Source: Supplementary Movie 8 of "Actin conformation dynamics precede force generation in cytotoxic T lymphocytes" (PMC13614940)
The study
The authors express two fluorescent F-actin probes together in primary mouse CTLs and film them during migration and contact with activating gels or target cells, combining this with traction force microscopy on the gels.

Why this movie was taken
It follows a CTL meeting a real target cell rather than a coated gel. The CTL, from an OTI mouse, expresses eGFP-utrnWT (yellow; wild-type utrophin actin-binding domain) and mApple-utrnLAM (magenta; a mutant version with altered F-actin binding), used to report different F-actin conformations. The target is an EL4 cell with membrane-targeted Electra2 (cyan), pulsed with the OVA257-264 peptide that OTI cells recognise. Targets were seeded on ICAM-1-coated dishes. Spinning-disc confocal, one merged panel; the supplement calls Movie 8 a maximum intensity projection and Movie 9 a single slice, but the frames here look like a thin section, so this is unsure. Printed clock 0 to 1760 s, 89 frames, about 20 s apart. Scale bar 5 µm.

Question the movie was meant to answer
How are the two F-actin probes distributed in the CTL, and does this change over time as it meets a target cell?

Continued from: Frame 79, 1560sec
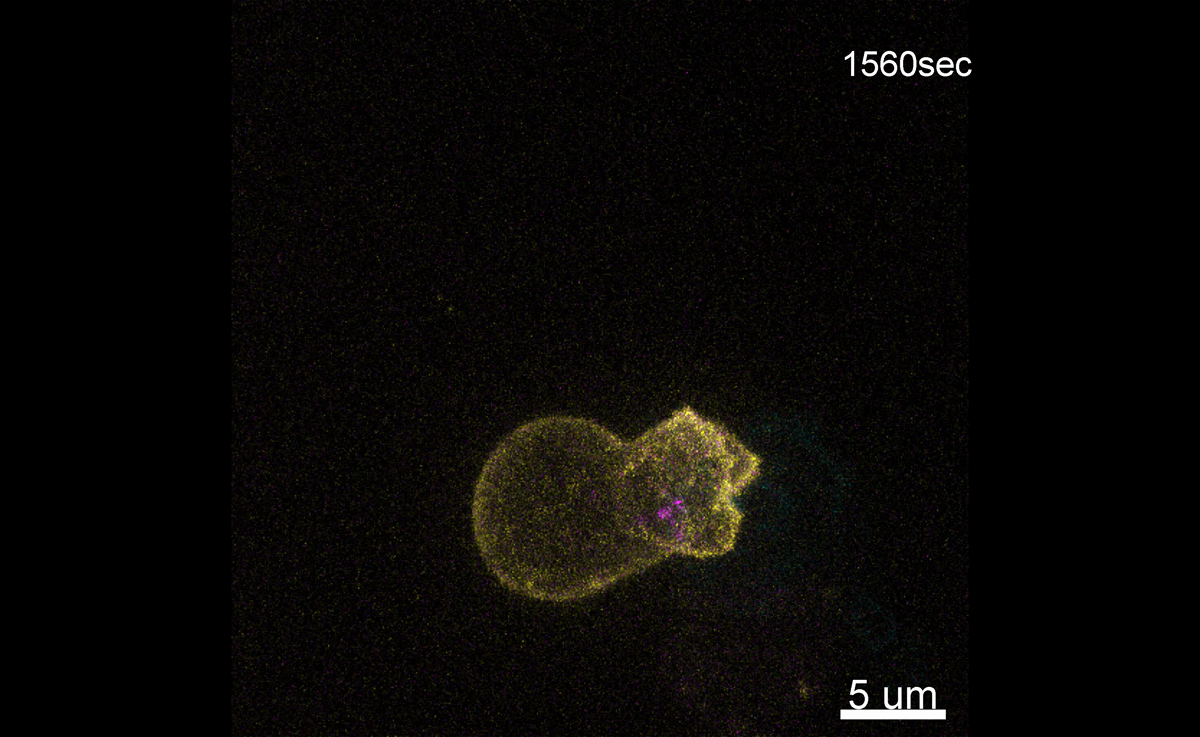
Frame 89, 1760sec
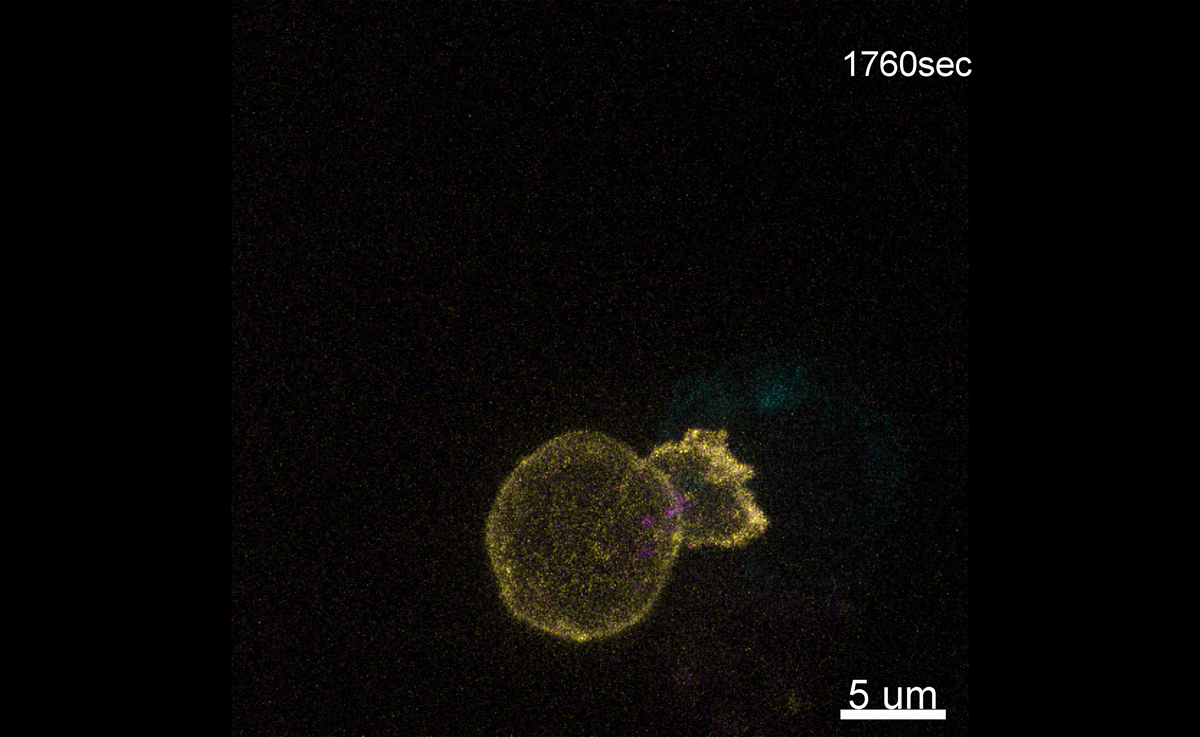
The CTL keeps its contact but gathers its body into a sphere, while its smaller front keeps reshaping against the target. The body widens from about 8.5 to nearly 10 µm as the tapered neck shortens, probably under even cortical tension. A curved F-actin wall inside the front recedes by 1660 s and merges with a nearly complete body outline by 1720-1760 s. A central slice (Movie 9) shows only the closed sphere by then, so the front lies at another height and overlaps the body and target in projection.

The front smooths, indents, sends out a horn about 2 µm long at 1720 s and retracts it into small spikes by 1760 s, so actin stays dynamic. Both probes mark this edge in nearly the same balance as the body, with at most slight utrnLAM bias at some tips. The early segregation is therefore almost lost here, although bleaching makes weak utrnLAM differences harder to see. The internal utrnLAM cluster stays at the body-front junction without entering the front further.

The EL4 cell persists as a faint round outline that broadens again to about 10 µm, with its bright membrane cluster returning. It has not disintegrated, and killing remains unproven.

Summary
The CTL crawls by building actin at a protrusive front while a cortex, probably contractile, follows behind; at a target, it turns this machinery to gripping and reshaping a contact. Before touch it tried a side lobe (20 s), dropped it (40 s) and advanced (60 s). It reached the EL4 cell at about 80-100 s and had largely stopped travelling by 200 s. The uropod merged into a rounded body by 300-320 s. The front became an F-actin ring around a thin centre: corners bright and middle thin in a central slice (Movie 9) from about 200 s to at least 780 s, and a tilted ring here (360, 700-740 s). The contact narrowed by 900-1000 s, and the CTL then spread a ring-edged lobe under or over the target (1040-1340 s). New lobes followed at 1420-1520 s, and by 1760 s a small, ruffled front adjoined a nearly spherical body. Contact persisted while the target spread, withdrew and, from 1420 s, rounded up. Adhesion therefore looks strong, and central actin clearing fits a lytic synapse, but signalling, granule release and killing were not shown.

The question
The probes separate along the CTL's polarity axis, and the pattern changes. utrnLAM fills the protrusive front and utrnWT the rear cortex and uropod, already at 0 s and most clearly at 60-80 s, so target contact does not create it. The separation survives early contact and stalling: at 60-260 s utrnLAM supplies about 60% of probe signal in the front quarter and 23% in the rear quarter. At the ring, both probes then mark the edges, with utrnLAM strongest at the lips. By 780-1000 s the shares converge to about 38% and 32% while the whole-cell share stays near 36%, so bleaching alone cannot explain the loss. utrnLAM bias returns with a new lobe at 1420-1480 s, then nearly disappears by 1760 s. These are shares of displayed signal from one cell, and late values also reflect bleaching. Force and filament conformation are not measured.

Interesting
1. The internal utrnLAM cluster starts near the uropod, reaches the contact side by 500 s and, in the central slice, lies at the membrane between two actin patches at about 940-1240 s. It may be lysosomal mApple, and so follow lytic granules. Confidence is high for the relocation, low to moderate for identity. Test: LysoTracker, granzyme B and a centrosome marker, with untagged mApple as control.

2. Target membrane appears inside F-actin rings (360, 700-740, from 1200 s), but the central slice shows a flat contact early and no lobe in that plane later. These are therefore probably a tilted synapse and then a CTL lobe lying across the target, not deep engulfed plugs. Confidence is moderate, because only one slice was compared. Test: full 3D reconstruction with Arp2/3 or myosin II inhibition, and targets without peptide.

3. utrnWT-rich patches extend from the notch (560-660, 920-1120 s), and a hook there moves and breaks up by 1480 s. All are missing from the central slice, so folding cortex on the upper or lower surface is more likely than deep uptake of membrane. Confidence is low to moderate. Test: label CTL membrane and extracellular fluid, image in 3D and inhibit myosin II or dynamin.

